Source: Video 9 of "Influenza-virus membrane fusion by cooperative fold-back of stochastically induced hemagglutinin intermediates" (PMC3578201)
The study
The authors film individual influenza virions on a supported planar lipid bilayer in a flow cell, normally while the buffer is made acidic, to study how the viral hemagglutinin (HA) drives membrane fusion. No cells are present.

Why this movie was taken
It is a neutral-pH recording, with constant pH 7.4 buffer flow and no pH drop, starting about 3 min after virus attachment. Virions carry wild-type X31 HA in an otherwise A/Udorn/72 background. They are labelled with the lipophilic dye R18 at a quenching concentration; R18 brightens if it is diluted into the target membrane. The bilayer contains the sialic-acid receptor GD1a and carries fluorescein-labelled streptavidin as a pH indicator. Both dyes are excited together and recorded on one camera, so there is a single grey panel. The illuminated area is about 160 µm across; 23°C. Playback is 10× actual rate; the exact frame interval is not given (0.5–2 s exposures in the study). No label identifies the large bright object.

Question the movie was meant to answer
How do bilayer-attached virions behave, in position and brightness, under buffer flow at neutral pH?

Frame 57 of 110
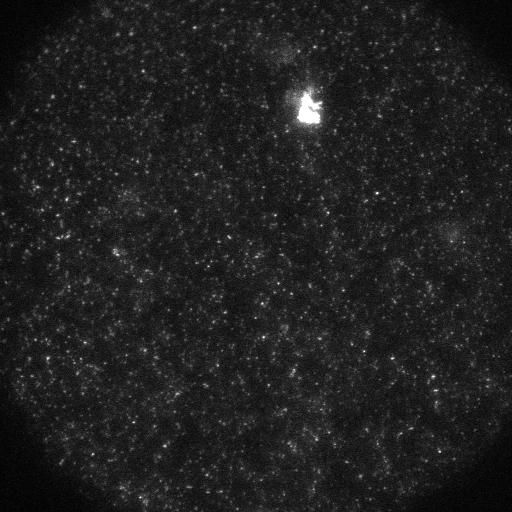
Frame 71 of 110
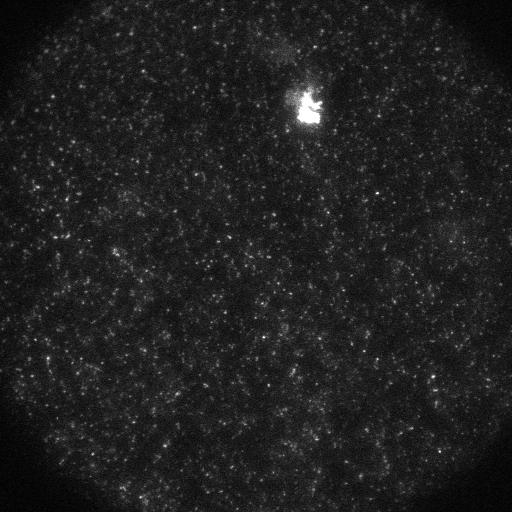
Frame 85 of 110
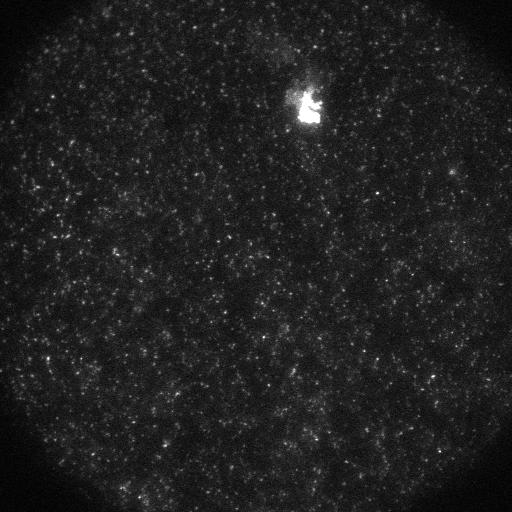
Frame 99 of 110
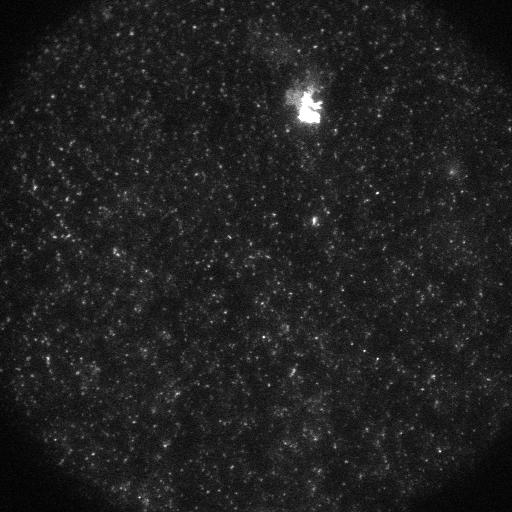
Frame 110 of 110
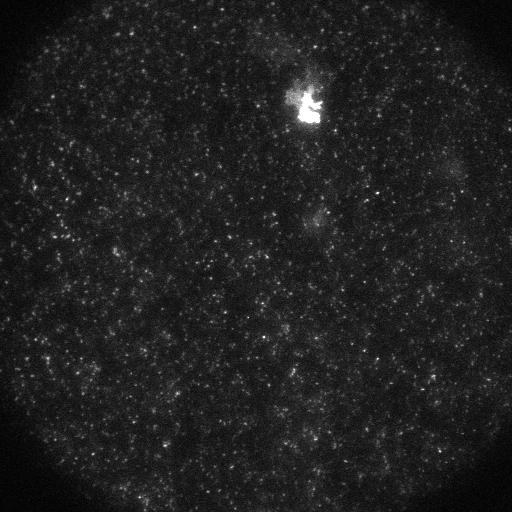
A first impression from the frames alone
One spot on the bilayer releases dye three times: a weak pulse, then two strong ones. Frames show a weak pulse near frame 67, then stronger pulses near 84 and 96. Each forms a point plus haze, fades, and is followed by a new bright core at essentially the same place. Bleaching and diffusion cannot restore brightness, so new dye must have dequenched or arrived. With about six sites over the whole illuminated field, repeated independent release at one place by chance is unlikely. Inference: one particle may hemifuse incompletely and release in steps (flickering lipid connection), adjacent dim virions may release in turn, or a bilayer defect may catch and merge passing lipid particles. The gaps (about 17, then 12 frames) are too few to call a trend.

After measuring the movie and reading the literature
One spot released viral dye three times
At neutral pH, one of six dye-releasing spots on an artificial membrane flashed and shed dye three separate times from nearly the same point; several clumped virus particles merging in turn is the likeliest cause, but this was not tested directly.

What caused the three flashes is untested: nothing here counts virions, and touching virions cannot be resolved. What is seen is one site, out of six in this movie, that released dye three times.

Influenza virions normally need acid to merge with a membrane. In this neutral-pH control a few places nevertheless flash and shed a spreading cloud. The paper says so, citing this movie.

The observation is sound. At one point the core brightens at frames 67, 84 and 96, each time followed by a halo. Drift is about half a pixel and neighbouring spots do not pulse. After correction the cores agree within about 0.3 pixel, or 90 nm. Dye added is about 2.7, 5.7 and 5.9 thousand units. Nothing is seen moving in beforehand.

The first reader missed a dim, immobile spot present from frame 1 and equally bright after the first pulse. Something was docked from the start. But the pulses centre about 0.3-0.5 pixel from it, so it may not be the source.

How much is one virion's worth? In Video 10, same lane after acidification, the median of 86 early releases is about 5,300 units. The pulses rank at the 24th, 49th and 50th percentile, their sum at the 93rd. Three ordinary-sized releases fit several virions fusing in turn. One virion paying out in parts should run down, though the sum does not forbid it. Against a clump, the resident spot is dim, near the 25th percentile of 31 pre-event spots.

Under low pH, same-place repeats occur too: 11 pairs among 158 events in Video 10 against 0.12 expected, and 11 among 469 in Video 1 against 0.64. Support is weak in Video 2 (3 of 292 against 0.5) and Video 4 (29 of 1,621 against 10). The counts are upper estimates because of crowding and brightness fluctuations; the traces viewed were chosen from the hits. They do not test neutral pH.

I favour sequential hemifusion within a clump (about 50%), then stepwise release by one virion (25%), then a fusion-prone bilayer defect (18%). The nearest opened paper is the source itself; beyond its neutral-pH hemifusion, only the triple release at one site is left as new. I did not find it described in the passages and the one figure (Figure 1) I read, nor in my searches. The closest idea elsewhere is slow or restricted lipid flow in cells. A second label counting virions at each spot would decide it.

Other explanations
1. One particle releasing dye in instalments through a connection that opens and reseals, about 25%. For: centres agree within about 0.3 px; the spot survives pulse 1; the sum is within the Video 10 single-event range (93rd percentile). Against: no fall in dye per pulse; the sum is 89 times the spot's quenched signal, where 31 coincident Video 10 events have median 17 and 90th percentile 86; pulse centres sit 0.3-0.5 px from the resident spot. Resealing itself was not tested.
2. A bilayer defect or unfused liposome that makes particles fuse there, about 18%. For: the paper names such defects as a cause of immobile virions; the resident spot would be a bystander, fitting its unchanged brightness and the offset. Against: no incoming particle seen, though a fast or very dim one could be missed.
3. Lipid shed from the large bright body, about 5%. Against: about 46 µm away, nothing seen crossing; Video 10 repeats appear in a field where no such body is seen.
4. Chance coincidence or imaging artefact, about 2%. Against: neighbouring spots do not pulse; positions stable; frame differences steady.

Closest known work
Nearest opened paper: PMC3578201, the source: same movie, neutral-pH hemifusion already reported. Left as new: only that 1 of 6 sites released three times.
PMC3974867 (opened, passages): single influenza virions in cells; slow dequenching explained by restricted lipid flow or 'multiple rounds of IAV fusion with small ILVs'. Closest idea of dye leaving in instalments; differs in being in endosomes, slow, without discrete pulses at one fixed spot.
PMC3150058 (opened, passages): the assay; hemifusion as a burst with an expanding cloud; no repeats in passages read.
PMC3407899 (opened, passages): review citing flickering HA fusion pores and restricted dye movement; not repeated bursts from one virion.
PMC4293572 (opened, passages): flavivirus particles, idealised single burst and decay; no repeats in passages read.
PMC4755761 and PMC3295812 (opened, passages): same group's assay; none found by keyword.
PMC8631473 (not opened, abstract only): vesicle fusion pores may flicker.

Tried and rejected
Arrival of a particle before each pulse: none in x and y kymographs. Drift, repeated frames, splicing: rejected. Falling dye per pulse, proposed as the mark of one source: not seen. Too much dye for one virion: inconclusive, 93rd percentile. Position test: cannot separate one virion from touching virions, 0.3 px being about virion size. Second-label test: cannot be run on these data. Repeat counts: the detector also takes brightness fluctuations and neighbours' haze, so counts are upper estimates; Video 2 (3 pairs) and Video 4 (threefold excess) give weak support; the Video 10 traces inspected were chosen from its hits. Larger second releases: absent in Video 4 (34 of 69) and partly explicable by a rising background. No trend in the gaps (about 17, then 12 frames) is claimed.

